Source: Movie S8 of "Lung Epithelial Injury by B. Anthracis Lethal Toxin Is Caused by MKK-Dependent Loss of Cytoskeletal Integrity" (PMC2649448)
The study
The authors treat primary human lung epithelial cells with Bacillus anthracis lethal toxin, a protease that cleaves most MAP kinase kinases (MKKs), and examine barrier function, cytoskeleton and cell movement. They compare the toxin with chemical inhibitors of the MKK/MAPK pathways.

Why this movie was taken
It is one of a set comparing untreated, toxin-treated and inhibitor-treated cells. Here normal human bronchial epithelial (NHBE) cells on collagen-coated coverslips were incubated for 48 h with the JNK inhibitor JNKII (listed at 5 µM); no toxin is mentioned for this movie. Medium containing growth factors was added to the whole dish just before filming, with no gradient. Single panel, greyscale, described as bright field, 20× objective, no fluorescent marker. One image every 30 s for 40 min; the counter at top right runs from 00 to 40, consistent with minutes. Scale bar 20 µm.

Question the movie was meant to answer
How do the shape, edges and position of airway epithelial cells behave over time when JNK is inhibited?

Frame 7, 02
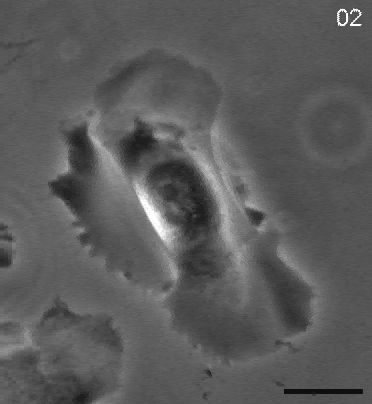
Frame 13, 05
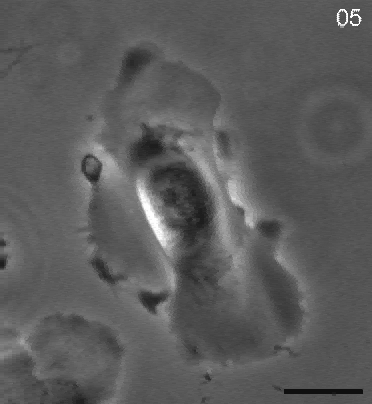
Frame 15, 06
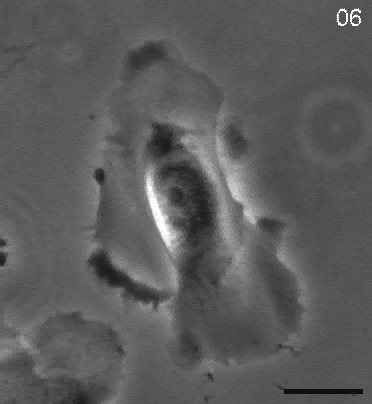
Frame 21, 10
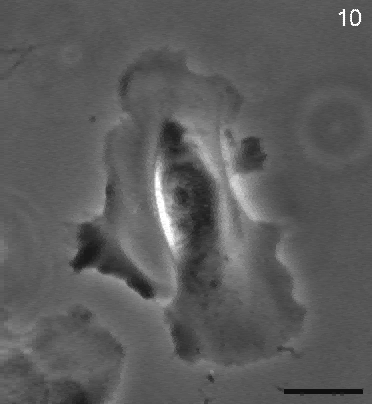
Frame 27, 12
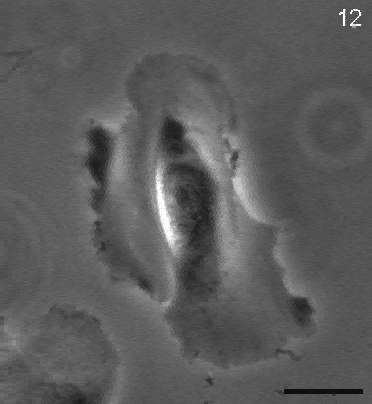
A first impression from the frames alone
Near-flank ruffling recurs about every 10 min and alternates between the two ends of the margin. Seen: the end toward the upper lobe ruffles strongly near clocks 4, 14.5, 25 and 35.5. The end beside the neighbour peaks in between, near 9, 18.5 and 33. Between peaks the edge often clears almost fully, and at 36-38 one dark band can be followed moving along the edge. Established: edge protrusion can be excitable and can propagate laterally in other cells. Inference: this flank may act as a short strip carrying a slow actin or Rho-family oscillation. The period is several times longer than a single ruffle's rise and collapse, so the recovery step, such as adhesion renewal or membrane supply, may set the pace. The background does not predict a rhythm. Only three or four cycles in one cell are available, and the far-end series has a gap near 28.

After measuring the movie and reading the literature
Ruffles run sideways along one cell edge
On one side of a single JNK-inhibited airway cell, dark membrane ruffles run sideways along the edge at 3-5 µm/min and the two ends ruffle in turn, but only two of six changes of end are one ruffle crossing the whole strip, and a regular ten-minute beat is not established.

Tests that are missing come first. This is one margin of one cell for 40 minutes. No second JNK-inhibited cell, no longer recording and no actin or Rho-family marker is available, so cause and mechanism are untested.

The left flank of this bronchial cell has a free strip of margin about 40 µm long. The reader saw its two ends ruffling in turn about every ten minutes. The alternation is real. Darkness peaks at the upper end near 4.5, 15, 25 and 36 min and at the lower end near 8.5, 18 and 34 min. The ends are active together in 1-2% of frames, against 12-17% after shifting one series in time, in all nine settings tried. Drift and brightness changes are negligible.

Ruffles also run sideways along the strip. Five of five fitted segments move along the edge at about 3-5 µm/min, four upward and one downward. For the first 26 min the upward bias exceeds all 300 shuffles; for the last 14 min the direction test did not pass (p=0.053).

Travel explains the alternation only in part. Of six changes of end, two are bands crossing the strip. In one the band stopped at mid-strip while a new patch began at the top; in two the other end started anew; the last upper peak is a separate small ruffle. A ten-minute beat is not established: upper-end intervals look regular under one definition, the fourth peak is weak, and the lower end skips a cycle and fits random timing.

One of five other movies, the cell given three inhibitors, clearly has repeated one-way ruffle travel, at intervals of about 8-15 min. The toxin and p38-inhibitor movies show slow drift or short slanted ruffles, untested. Untreated cells make almost no dark ruffles, so no link to JNK can be claimed.

The best account is familiar: sideways-spreading protrusion in an excitable edge, with restarts where the edge has been quiet. I put that at about 50% for the alternation; competition for a shared resource is the main rival.

The source paper mentions profound ruffling and shows one still of this cell in Fig 4B; I found no ruffle timing or lateral travel in the passages and figures opened. The nearest opened paper already describes lateral protrusion waves and ten-minute lamellipodium cycles in epithelial cells; microglia show an alternating ruffling zone. What remains is a new instance, plus one apparent switch to back-and-forth travel, seen once.

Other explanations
1. Competition for a limited pool (membrane, actin, Rac) makes one end quiet while the other ruffles. For: total strip darkness varies less (CV 0.41) than either end (0.72, 1.20); fits the 4 of 6 changes of end without a full crossing. Against: does not by itself give sideways travel. About 25%.
2. Ruffles that start at random along the edge, each drifting sideways, alternation by chance. For: 7 peaks in one cell; lower intervals irregular (P=0.52). Against: co-activity far below shifted series. About 15%.
3. Clock-like standing oscillation, ends in antiphase. For: upper intervals 10.5-12 min under the strict definition. Against: a missing lower cycle, definition-dependence, sloping ridges. About 7%.
4. Triggering by the neighbour cell. For: the lower end faces it. Against: ruffles also start at the top; the S5 cell has no visible neighbour. About 3%.
5. Drift, focus, exposure or compression artefact: against, a check and frames in checks. <1%.

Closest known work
NEAREST, opened in passages: PMC3914813, Formation of Transient Lamellipodia. It reviews lateral waves round spreading cells, bulges travelling laterally, a lamellipodium circling a PAK3-depleted Drosophila cell, and about 10-min lamellipodium cycles in epithelial cells, and models them as excitable with a refractory period. Same: timescale, lateral travel, repetition. Left as new: an instance in a JNK-inhibited human bronchial cell with the two ends of one strip excluding each other.
PMC6705860, microglia, opened in passages: alternating active zone of peripheral ruffles on the leading front, about 6-s ruffle period, migrating cell; cites Döbereiner 2006 'Lateral membrane waves constitute a universal dynamic pattern of motile cells' (not opened).
PMC12380181, opened in passages: excitable-network review.
PMC7380942, abstract in searches plus few passages: Rac1/Rho oscillations and waves at cell edges; plausibility only.
PMC5217063, Min proteins, abstract only: pole-to-pole versus travelling waves set by geometry; analogy only.

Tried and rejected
Missing tests first: hours-long recordings, more JNKII cells, actin or Rac/Rho markers and a like-for-like strip test in other cells cannot be run on these data; S2 and S6 were not opened.
Rejected: 'one wave shuttles end to end' (2 of 6 changes of end). Rhythm (1 end definition P=0.02; lower end P=0.52). A shared 10-min period across movies. Late-half direction bias (p=0.053). Centroid fits to the later S5 waves gave poor or wrong-sign slopes (r 0.45 and -0.40) because ridges overlapped; the later ridge fits (about 10 deg/min, r>=0.96) used preset sloping windows that favour that slope, so I rely only on the unwindowed asymmetry. Automatic edge tracking in S3 was unreliable, so faint edge waves in untreated cells are not excluded. Sector lags in a check were mostly at the search limit or weak and are not used.

